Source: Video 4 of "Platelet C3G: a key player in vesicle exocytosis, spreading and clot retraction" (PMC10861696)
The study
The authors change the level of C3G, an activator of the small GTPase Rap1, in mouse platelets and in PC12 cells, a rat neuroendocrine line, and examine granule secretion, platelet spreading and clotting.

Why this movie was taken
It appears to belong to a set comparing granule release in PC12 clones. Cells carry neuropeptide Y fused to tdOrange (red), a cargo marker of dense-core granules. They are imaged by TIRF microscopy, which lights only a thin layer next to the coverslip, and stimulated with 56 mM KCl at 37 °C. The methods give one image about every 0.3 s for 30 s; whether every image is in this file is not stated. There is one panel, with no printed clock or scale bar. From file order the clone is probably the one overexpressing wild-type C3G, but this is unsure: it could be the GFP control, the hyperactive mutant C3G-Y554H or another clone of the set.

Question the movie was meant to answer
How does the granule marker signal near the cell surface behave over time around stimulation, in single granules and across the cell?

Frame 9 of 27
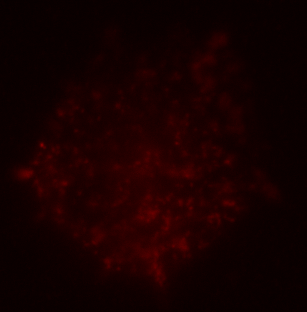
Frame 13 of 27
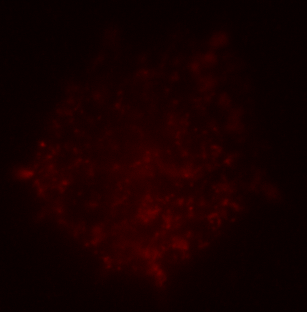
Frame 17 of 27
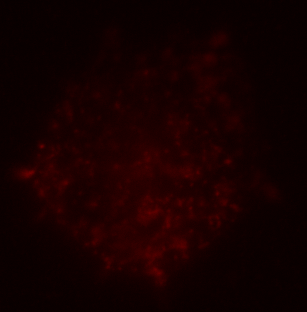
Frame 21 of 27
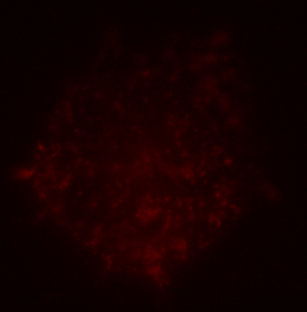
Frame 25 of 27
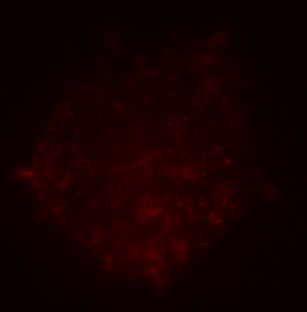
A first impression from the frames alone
Ring-like NPY structure forms, persists, opens into a chain and compacts. Seen: an open arc becomes a small ring with a dark centre by about frame 9, keeps that shape for roughly ten frames, opens on one side around frames 19-21 and draws into a bright compact cluster by frames 23-25 without losing its signal. Several granules jostling independently would not be expected to hold a ring for so long. Inference: the granules may sit around a common organiser such as an actin ring, an adhesion or an endocytic or macropinocytic pit, or the ring may be the rim of one large compartment or compound-fused granules whose cargo stays trapped. C3G and Rap1 act on adhesion and actin, which makes a cytoskeletal organiser plausible but untested here.

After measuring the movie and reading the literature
A granule "ring" is probably several neighbouring granules
In one cell, one ring of granule marker is visible for about ten frames, but it separates into three or four slowly moving bright spots plus a faint one, and simple circle-like groups of spots are no commoner there than chance placement gives.

No actin, membrane or outside dye was imaged, so no cause could be tested; this report rests on one ring in one cell.

Granule cargo near the coverslip in PC12 cells appears as crowded small spots. The first reader saw spots at one margin make a ring, hold it, open and compact, and proposed a common organiser or one large compartment.

The shape is in the pixels. From about frame 8 to 18 there is a rounded outline with a dark middle, about 4.5 pixels in radius, and by frames 23-27 a compact group. Drift, saturation and repeated frames do not explain it. Signal is kept: net signal rises 1.10-fold between frames 9-11 and 25-27, against a median of 0.72 and a 95th percentile of 1.13 elsewhere.

The ring does not behave as one object. Three spots are followed in 27 of 27 frames; a fourth joins at the top around frame 7 and a faint one sits at the otherwise weak bottom. The opening is mainly the lower-left spot moving up to its neighbour. Separate spots fit better than a smooth annulus, but with many more parameters.

The reader argued that independent granules would not hold a ring so long. Rim spots shift only 1.3-2.1 pixels over a ten-frame span, so a 4.5-pixel arrangement can survive. They are nevertheless more mobile than the cell's median of 1.0 pixel. Circle-like groups are not enriched: 8 observed, 8.9 expected here, and within the chance range in three other movies, at the upper edge in one noisy file. That test uses spot positions, not image continuity; by eye this ring is the most coherent candidate displayed.

The main evidence for an organiser is shared motion. Over the whole movie the three tracks correlate as strongly as only 1 of 44 neighbouring triplets (lag 3) and 2 of 50 (lag 1). While the ring exists the excess is weak (10.7% and 25.8% as high). During compaction it is present at lag 1 (1 of 23) and absent at lag 3. The site was chosen after looking. Granules carried in actin cages are known in chromaffin cells (PMC6190647), so even this reading would be a new instance of a known kind.

The source paper's Fig. 6 and PC12 text report single vesicles and counts, with no ring. I commit to a passing arrangement of neighbouring granules (about 70%), with a shared scaffold as the main rival (about 22%). Nothing here bears on C3G, Rap1 or adhesion.

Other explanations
1. Granules attached to or embedded in a moving shared scaffold such as a cortical actin cage (about 22%). For: shared motion over the whole movie (above); at lag 1 in frames 16-27 the mean is 0.27, reached by 1 of 23 triplets; rim spots keep their shape although mobile. Published in chromaffin cells (PMC6190647). Against: in frames 1-18 the excess is weak (0.28 at lag 3, 10.7% of triplets as high; 0.07 at lag 1, 25.8%), and at lag 3 in frames 16-27 it is absent (-0.05). Six track windows were tried, the site was chosen after looking, and circle-like groups are not enriched. Untested: actin.
2. Rim of one large or compound-fused compartment (about 6%). For: dark centre, signal retained. Against: discrete spots predate and outlast it; lower-left spot moves from y 223 to 217; uneven rim; a smooth annulus fits less well, R2 0.70-0.82 against 0.85-0.89 for 5-6 spots. That fit is weak evidence: the spot model has 23-27 parameters against 11, several spot widths hit the allowed limit, and no penalty was applied. Untested: membrane label.
3. Endocytic or macropinocytic pit (about 1%): untested, no outside dye.
4. Imaging artefact (about 1%): drift at most 0.2 px, distinct frames, neighbours keep their own shapes.

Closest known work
Nearest: PMC6190647 (opened, passages): chromaffin-cell vesicles attached to or embedded in dynamic F-actin cages, displaced about 0.5-0.6 um by expansions and retractions on stimulation. Same: granule groups shifting together in stimulated neuroendocrine cells. Differs: actin imaged, confocal, no cargo ring. Left as new: only this one unexplained arrangement in a PC12 cell.
PMC5748413 (opened, passages): review, secretory machinery at borders of actin cages; general support for rival 1.
PMC4661413 (opened, passages): PC12, TIRF; 56 mM K+ mainly releases resident vesicles, without the PIP2 hydrolysis seen at 95 mM. No ring in the passages read.
PMC6895052 (opened, passages): FTY-720-induced fusion of NPY granules; no transient ring in the passages read.
PMC11795275 (opened, passages): probes for compound exocytosis; release events, relevant to rival 2.
PMC10861696 (source, opened): no ring in PC12.

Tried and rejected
Image ring detector (rim minus centre): this site scored 0.27-0.29 and was top in the first two windows of its movie, but similar or higher scores came from scattered spots and noise in all four movies, so score alone does not single it out. First-pass rim correlations in y of 0.65-0.88 for four of six pairs were replaced by mean-subtracted vector correlations with a neighbour-triplet null. Per-frame centre search was unstable because the bottom is open. My first version misread the cell's ten-frame displacement (1.9 px is the 75th percentile; the median is 1.0) and called the loss of shared motion during compaction general when it holds at lag 3 only; both are corrected here.

